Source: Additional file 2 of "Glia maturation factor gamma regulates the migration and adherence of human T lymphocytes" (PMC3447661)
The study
The authors use lentiviral shRNA to lower GMFG, a protein of the actin-depolymerising factor homology family reported to interact with the Arp2/3 complex, in human T cell lines and in IL-2 dependent T cells from peripheral blood. They then test cell movement, adhesion and integrins.

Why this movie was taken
It is the first of four example clips (Additional files 2 to 5) of GMFG-knockdown (GMFG-KD) primary human T lymphocytes on a fibronectin-coated surface; a separate clip (Additional file 6) shows a control cell. It is a single grey-scale panel with a shadowed, relief-like transmitted-light look; no fluorescent marker is mentioned. There are 181 frames of 72 by 76 pixels. Frame interval, total duration and scale are not stated, no clock or scale bar is visible in the frames shown, and it is not stated whether the chemokine SDF1 (CXCL12) was present in this clip.

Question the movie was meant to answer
How do the shape and position of a T cell with reduced GMFG behave over time on fibronectin?

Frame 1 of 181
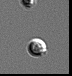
A primary human T cell crawls by coupling two machines. At the front, the Arp2/3 complex nucleates branched actin that pushes the membrane outward; at the rear, myosin II contracts and squeezes the body forward. Integrins, on fibronectin mainly α4β1 and α5β1, anchor the actin to the surface and must let go at the back for the cell to advance. In other work, GMF proteins bind Arp2/3, break branch junctions and restrain new branching, so they help turn the network over. Lowering GMFG here tests whether a T cell can still build, dismantle and reposition its protrusions, and release its adhesions, well enough to travel.

At the start, the knockdown cell is compact and nearly round, without a broad lamellipodium or a drawn-out uropod. Its steep relief shading suggests a thick body, probably little spread on the fibronectin. The outline is broken at one place, where a small knob projects from the margin; it could be a new pseudopod, a bleb or a short uropod, and one frame cannot tell which. The cell therefore has at most a weak visible polarity, and its direction of travel, if any, is unknown. A second cell, cut off by the field edge, lies well clear of it.

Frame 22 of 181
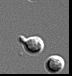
The knockdown T cell polarises and extends, but does not turn that extension into lasting travel. The first knob is gone by frame 2, so it was transient, and from frame 4 a new pseudopod forms on roughly the opposite side. This probes with a ragged tip until, around frames 15 to 20, cell contents fill it and the cell becomes elongated, then two-lobed with a waist. By frame 22 the front lobe has thinned to a narrow arm and the bulk has rounded up again behind it.

The rear edge advances by only about a fifth of a diameter, and the body by about a quarter. Actin assembly and contraction therefore both seem to work; the missing step is probably a front grip firm enough to pull the body through, or rear release. Between frames 18 and 21 the tip swings sideways by about half a cell diameter, and by 22 it is drawing back, so nothing shows that it was anchored. One cell cannot pin this on GMFG loss.

Round cells and small fragments cross the field near it from frame 17, changing place from frame to frame without protrusions, so they are probably carried by flow.

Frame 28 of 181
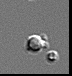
The knockdown T cell abandons its first front and starts another on the opposite side, reversing its polarity without moving its body. The arm shortens to a stub by frame 23 and is almost absorbed by frame 25. Its tip comes back to the body rather than pulling the body forward, which favours a poor front grip. The actin in the arm was probably dismantled and its membrane drawn back by cortical tension, so retraction still works despite reduced GMFG.

After a nearly round pause at frame 26, a ragged protrusion erupts at frame 27 and becomes two rounded lobes by frame 28. These may be competing Arp2/3-driven pseudopods or pressure-driven blebs; their shape alone cannot decide.

The large round neighbour leaves, and a smaller round cell or cell fragment sweeps past, probably carried by flow. It passes within about a fifth of a diameter, on the side where the new front appears, but a gap remains visible, so nothing shows that it triggered the front.

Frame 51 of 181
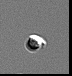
The knockdown T cell keeps making protrusions but stabilises none, so it works in place: its body ends within about a tenth of a diameter of where it sat at frame 28. The two lobes pass into a broad, two-cornered front (32 to 35) that has shrunk to a faint flap and a knob by 36. A point then appears on the opposite side (38 to 40), and two small projections on the first side (43) fill briefly with cytoplasm and are gone by 47. The largest effort comes at 48 and 49, when a blunt lobe pushes out from a third side and the cell becomes about 1.4 times as long as wide. It has collapsed by 50, and a short hooked projection starts on the first side at 51.

Fronts start more often on the first side, but at least three sides are used, so any lasting polarity is weak and what fails is consolidation. Actin assembly and retraction both evidently continue. Because the cell stays put while other cells are swept by, it is probably still held by integrins, which keeps inadequate release plausible alongside poor front grip. At 46 and 47 its footprint is about a sixth smaller than at the start while its relief is stronger, so it probably rounds up taller, although a focus shift could add to this.

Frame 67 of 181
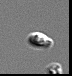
The knockdown T cell again turns local probing into whole-cell elongation, and this time the front lasts longer than the lobe at 48 and 49. The hooked projection becomes a small fork by frame 54 and is absorbed by 55, and the cell stays nearly round through 60. A narrow projection then forms on the same side at 62, broadens into a taper by 64, and by 67 the body is a long oval with textured contents reaching toward a blunt front. This return suggests that one side is favoured between failed attempts, although the lobe at 48 and 49 shows that the bias is not strict.

The cell narrows as it lengthens, so cortical contraction probably pushes cytoplasm into a front opened by actin assembly or pressure. The front gains roughly a third of a cell diameter while the rear advances only slightly, so this is extension, not yet travel.

A neighbour arrives and then stays put from frame 56, probably adhering; that weakens the inference that staying put is peculiar to the knockdown T cell.

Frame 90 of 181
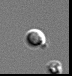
The knockdown T cell reverses its polarity twice and ends with almost no net travel. The extended front collapses by frame 71, and by 75 a thick arm reaches about half a cell diameter beyond the former rear. This time the body follows: by 79 its bulk lies nearer that side and the opposite edge has withdrawn. Rear release can therefore occur at least partly, favouring unstable front grip or polarity over a permanently stuck rear. The gain is lost when the cell rounds up and recoils by 82. A tapered projection then forms on the original side at 86 and shrinks to a knob by 90.

My suggestion of polarity persisting toward one side needs revising: the cell now alternates between ends of roughly one axis. Competing actin fronts, with contraction collapsing each in turn, could produce this, but myosin and Arp2/3 are not visible. The neighbour shifts slightly in a similar direction, so drift may explain the small residual displacement.

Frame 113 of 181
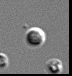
The knockdown T cell enters a quieter phase, in which it still remodels its cortex but neither forms a lasting front nor travels. The knob first lengthens again into a short forked taper at 92 and 93, then shrinks from 94 and is gone by 98. A small, ragged projection appears at 99, roughly a quarter-turn around the margin, and by 103 has moved further round to another side, as a ruffle travelling along the margin would. By 105 it has disappeared and a sharp ridge crosses the body, possibly that ruffle folding back over the cell. The cell broadens into an oval at 109, puts out a brief spike at 112 and is round by 113.

The off-axis projection weakens my idea that polarity simply alternates between two ends. Small actin-driven or pressure-driven fronts probably still start, but none recruits the whole body as before.

The body's slight shift matches that of the long-standing neighbour, so it is probably drift rather than crawling. A second neighbour arrives at 107 to 109 and stays, probably adhering. A speck beside the cell at 113 lay at the field edge one frame earlier, so it was probably debris carried past rather than a shed fragment or process.

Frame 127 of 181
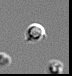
The knockdown T cell leaves its quiet phase, makes two whole-cell extensions in a row, and its body gains a little ground. Still round at 115, it has two separate projections by 118. By 120 cytoplasm has filled both ends, bending the cell into a bean with a notch between them, as if two actin fronts competed without either winning. Contraction probably then collapses this shape, leaving a rounded, grainy body with a fine spike at 122. At once a new front opens at 123 near one of the earlier ends, and by 124 textured contents have moved into it, leaving a smooth rear lobe behind a crease. This too has collapsed by 125.

By 127 the body lies about a fifth of a diameter toward the side that had protruded, while neither neighbour shifts that way to match. Uniform drift therefore does not explain the step, though whether it lasts is unknown.

A thin margin now surrounds a smaller central mound, so the cell may be spreading on fibronectin, although a focus change could exaggerate this. Two points on its trailing flanks could be adhesions lagging behind, or new protrusions. The speck crossed to the other side of the cell by 114 and had reached the field edge by 115, so it was loose debris.

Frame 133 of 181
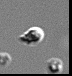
The knockdown T cell becomes very active again, but spends this activity on rapid polarity switching and gives back most of its recent advance. One of its two trailing points lengthens into a kinked projection at 128, then shortens at 129. Its tip moves outward, so it was more likely a new protrusion than a lagging adhesion.

At 130 the cell protrudes at both ends. By 131 the opposite end has won: cytoplasm fills a smooth taper there and the old knob is gone. That front is a blunter point at 132, and by 133 the cell tapers the other way, with a rounded back where the front had been. Probably each actin-driven or pressure-driven front is collapsed by contraction before its adhesions mature, although neither is visible.

The body shifts back already at 128, so the earlier step was not consolidated, and my suggestion of spreading weakens because the footprint does not keep growing. The neighbour moves little and not in step, arguing against shared drift.

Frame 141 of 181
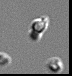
The knockdown T cell drops its latest front and protrudes twice in a new direction, moving its bulk forward while its rear follows only part of the way. The taper extends at 134 but is gone by 135, when a narrow projection appears on the far side; this is a long cone by 136. By 137 contents have pushed into the cone, leaving a rear lobe behind a waist. The cell then snaps back to round at 138, close to where that rear lobe lay, so the first attempt fails.

A broad, flared front forms on the same side at 139 and 140. By 141 most of the cytoplasm has passed into it, again leaving a narrower rear lobe. From 138 to 141 the front gains about 0.4 of a diameter and the rear about half as much. Contraction behind the waist is probably driving this flow. The flared edge would fit branched-actin protrusion better than a smooth bleb.

Reusing one side after collapse suggests some polarity memory. The lagging rear keeps incomplete release plausible, alongside poor front grip, though the cell could simply be mid-step. The neighbours barely move, so drift is unlikely.

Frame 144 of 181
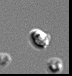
The knockdown T cell loses its half-step: its front withdraws first, then the body gives the ground back and overshoots the other way. At 142 the waist has filled and the rear lobe has merged into the body. The front edge has pulled in by nearly a quarter of a diameter while the rear edge has advanced by less than a tenth, so this rounding is mostly front retraction and does not show that the rear let go. The flared front is reduced to a broad edge. The body has rounded and moved back at 143, and by 144 it is a squat oval whose edge lies beyond the old rear by about a third of a cell diameter.

No long protrusion leads this reversal. A broad new front, hinted at by a faint rim on the advancing side, could drive it, though that rim may be optical. Alternatively, a poorly anchored cell recoils or is pushed by flow; a blurred object is in the field at 143, but the neighbours stay put, so uniform drift is unlikely. A small knob at one end of the oval may be another pseudopod or bleb. Poor front grip or unstable polarity fits this collapse directly, while the state of the rear stays open.

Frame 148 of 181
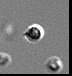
The knockdown T cell shifts about a third of a cell diameter while repeatedly reshaping its margin, with no stable leading front. The knob at 144 is replaced at 145 by a crescent-shaped fold behind a cleft, which has merged into a rounder body by 146. At 147 the cell is egg-shaped, with a small lobe at its narrow end; by 148 that lobe is absorbed and a sharp point projects about a quarter-turn away, roughly toward the side the body is moving to.

The point could be a new actin-driven pseudopod, but it appears after most of the shift, so it cannot have caused it. The neighbours move slightly the same way but much less, so drift explains only part. Weak anchorage with cortical contraction, or passive rolling, are other possibilities.

The faint rim stays on the same flank although the body moves across it, so my suggestion at 144 that it marked a driving front weakens. A blurred object appears nearby at 148, out of focus and not touching.

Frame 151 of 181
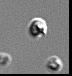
The knockdown T cell turns its point into a broad front, loses it almost at once, and then protrudes on another side, so polarity switches again before a front can carry it. At 149 the point has opened into a wide, scalloped edge with a small knob, which fits branched-actin ruffling better than one smooth bleb, though the knob itself could be a bleb. By 150 this front has collapsed into an angular body, and a flap separated by a cleft lies roughly opposite the old point. At 151 the flap has merged into a rounded shoulder with a crease and a short spike, probably a ruffle folding back.

The body has moved about a third of a cell diameter, partly toward the flap, while the neighbours barely move. Drift or purely passive rolling is therefore less likely than at 148, since here protrusion precedes part of the shift. The rim on the trailing flank fades as the body leaves, perhaps a thin margin being released, though focus could do this too.

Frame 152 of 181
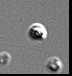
The knockdown T cell rounds up and shifts by about a quarter of its diameter in a single frame, apparently led by contraction rather than by a new front. The trailing edge advances further than the leading edge, so the cell shortens along its path, and no broad protrusion shows ahead of it. The short spike has been absorbed and the crease has closed to a small notch, as expected of a transient ruffle, though a reabsorbed bleb could look similar.

Cortical myosin probably draws the rear in, and the rear evidently lets go, again arguing against a permanently stuck rear. A thin curved fold now lies just inside the trailing margin; it could be slack membrane gathered by that retraction, or another ruffle. Passive rolling would also rearrange these surface features.

The two neighbours move only slightly, in opposite directions, so uniform drift cannot explain the shift. The cell is again compact, with little visible polarity to sustain this movement.

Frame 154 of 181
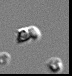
The knockdown T cell repolarises at once and now combines extension with rear advance, the closest it has come to a crawling step. At 153 a small lobe pushes out roughly along its recent path, while a thin curved margin appears on an adjacent flank. By 154 the lobe is no longer distinct, and a broad, angular front has grown on the flank with the thin margin, reaching about two-thirds of a cell diameter past the old edge. That margin was therefore probably a real, thin lamella, and the flared corners fit branched-actin protrusion better than a smooth bleb.

Textured contents fill the front, while a rounded rear lobe remains behind a waist, as if contraction were squeezing cytoplasm forward. The rear edge advances about a third of a diameter over the two frames, so its adhesions can release while the front extends. My expectation at 152 that polarity was too weak to sustain movement was premature. The neighbours barely move, so drift cannot explain this; whether the front will hold is still open.

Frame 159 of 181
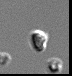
The knockdown T cell loses its crawling step and repolarises toward its former rear, so the front at 154 did not hold. At 155 that front's flared corners have smoothed and the waist has filled; by 156 the cell is round. The front edge has retracted about half a cell diameter while the old rear has moved outward, as expected if contraction recoils a poorly gripped front.

A new front forms on the old rear side at 157, with a lobe and a short spike. By 158 cytoplasm fills it and the cell is a long oval; the front's irregular edge and spike suggest actin-driven protrusion. By 159 the cell has shortened to a wedge: the trailing edge advances a little, but the front's outer corner withdraws and its flank is notched, so this front is already being remodelled.

The body ends roughly two-thirds of a diameter from where it was, mostly undoing the recent advance. The neighbours barely move, so uniform drift is unlikely. Unstable fronts still explain the poor travel better than a stuck rear.

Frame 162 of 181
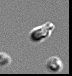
The knockdown T cell keeps an active front for three frames but steers it round the margin, so it turns rather than travels. At 160 the narrow end of the wedge lengthens into a creased taper and the flank notch fills. By 161 that taper is gone and a ragged, two-pronged front projects about a sixth of a turn further round; its irregular edge fits actin-driven ruffling. By 162 the cell is elongated a similar step further in the same direction, with textured contents reaching a knob beyond a slight neck. The knob could be a pseudopod or a bleb.

Unlike earlier collapses, the cell does not round up between fronts in these frames. Probably each new front starts beside the fading one, although the cell could also swing about a held rear. One flank stays nearly in place while the side that carried the taper withdraws by over half a diameter, so release there works. The neighbours barely move, so drift is unlikely. Whether this front will pull the rear along is not yet visible.

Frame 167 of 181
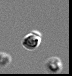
The knockdown T cell fails to pull its body into the new front, rounds up, and then shifts toward its former rear. At 163 the cell is at its longest in this stretch, with a ragged, flared front, while the rear stays nearly in place. By 164 that front has collapsed into a broad crescent with a sharp corner and a small side lobe, and by 165 the cell is round near the old rear. Contraction probably recoils a poorly gripped front, so the steering seen through 162 did not last.

A short spike and a faint thin margin appear on the old rear side at 165 and 166, before most of the movement. At 167 the body shifts about a third of a diameter that way, and the margin widens. A thin lamella may therefore lead this step, though focus could exaggerate its rim. The opposite edge withdraws, leaving a cleft-bounded cap that could be a fold, a bleb or a short uropod. The neighbours barely move, so drift is unlikely.

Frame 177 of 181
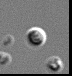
The knockdown T cell draws out a tail, fails to release it, and recoils toward it. By 169 the body has moved on and the cap at its back has become a thick arm, whose outer end stays nearly where the cap was through 170. The cap was therefore more likely a uropod-like rear than a loose fold or bleb, and it was probably held by integrins. Meanwhile the leading side ruffles and then spreads into a broad, angular front.

By 172 that front has withdrawn by well over half a cell diameter, and a sharp corner points toward the adhering neighbour without clearly touching it. Contraction then probably rounds the cell: it is an oval at 174 and has a smooth, round outline by 177, with folds still on its upper surface, about a third of a diameter past its 167 position, toward the old tail.

Here the rear outlasts the front, so my preference for poor front grip over a stuck rear was too one-sided; rear release seems to vary. The long-standing neighbours barely move, arguing against drift, though a small round cell or fragment has arrived nearby.

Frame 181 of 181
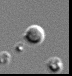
The knockdown T cell ends the clip in a round, nearly stationary pause, with only brief local probing. The surface folds left at 177 fade by 180, so membrane gathered during the recoil was probably taken up or redistributed, although a focus change could also soften them. A small, faint flap appears on one flank at 179 and is gone at 180, and a short point projects from nearby at 181. Actin-driven protrusion or blebbing probably still starts, but no cytoplasm follows.

The body shifts by only about an eighth of a diameter, and one neighbour moves slightly the same way, so drift may contribute. The small cell or fragment comes close and into sharper focus, probably settling, without clear contact.

Across the clip, this T cell's main difficulty is turning frequent protrusions into sustained travel. Unstable fronts and variable rear release both fit, but one cell cannot assign that to GMFG loss.

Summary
A T cell crawls when branched actin or pressure opens a front, integrins grip fibronectin, and contraction brings the rear forward. This GMFG-knockdown cell repeatedly starts that cycle but rarely completes it. It elongates into two lobes by frames 15-20, collapses, and protrudes on the opposite side at 27-28. It then probes in place on several sides, with a brief blunt lobe at 48-49, elongates again at 67, switches ends at 75-79 and recoils by 82. A quieter phase follows (about 94-115), interrupted by ruffling at 99-104. Frequent repolarisation then begins (116-172), with two extensions at 118-124 and a near-crawling step at 153-154 that is lost by 156. A tail holds while the front spreads and withdraws (169-172), and the cell ends round (177-181).

It finishes about 0.6 cell diameters from its start. About half of that shift comes after frame 57, when an adhering neighbour creeps the same way by a similar amount, so little of it need be crawling. Its steps meanwhile add up to well over ten diameters.

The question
The movie answers partly. It clearly shows the behaviour of this cell: it alternates between round (26, 90, 181) and elongated or angular (19, 67, 141, 154, 163), reverses direction often, and gains almost no ground relative to its activity. Thus protrusion, contraction and retraction all still operate, while sustained travel fails. Frames 141-144 and 154-159 show unstable fronts; 152-154 show rear release; 169-172 show a rear that lags. In the paper's other three knockdown clips the cells also change shape vigorously yet end within about 1.2 diameters of their start. In its control clip, by contrast, the best-followed cell keeps a trailing tail over long stretches and moves about ten diameters, so what the knockdown cell most clearly lacks is lasting front-rear polarity. This comparison is suggestive, not proof: every control cell, even a freshly landed round one, moves roughly the same way, so flow may contribute; the knockdown clips are tightly cropped around chosen cells; and knockdown level, chemokine status, frame interval and scale are not given. Adhesions, actin and myosin are invisible.

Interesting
1. *Polarity reorients in different ways.* Fronts sometimes switch ends (67-79, 131-133) and once step round the margin without rounding (160-162). Competing actin fronts could explain both; GMF proteins in other work inhibit Arp2/3 nucleation and remove branches (PMC6057921), so losing GMFG might leave fronts hard to dismantle or to focus. I am confident of the shapes, not the mechanism. Imaging F-actin, Arp2/3 and myosin in knockdown, control and rescued cells would test it.

2. *Rear release varies.* The rear advances by about a third of a diameter at 152-154, but a tail persists at 169-172. Local integrin retention could cause this; confidence is moderate, because recoil and adhesion look alike here. A held tail is not in itself a defect, since the control cell trails one for long stretches while advancing. Interference reflection or TIRF imaging of adhesions, with α4 or β1 blockade, would distinguish them.

3. *Activity comes in bouts.* Followed in every frame, the body moves about 0.05 diameters per frame during 94-115 but about 0.2 during 133-177, and is clearly elongated in about half the later frames against about one in twenty in the quiet phase. It then stops within a few frames. The neighbours stay nearly still throughout, so a change in drift does not explain it. Fluctuating signalling, or a changing medium, might; confidence in the bouts is good, in the cause low, because it is one cell. Outline tracking of many cells, with calcium or RhoA reporters, would test it.

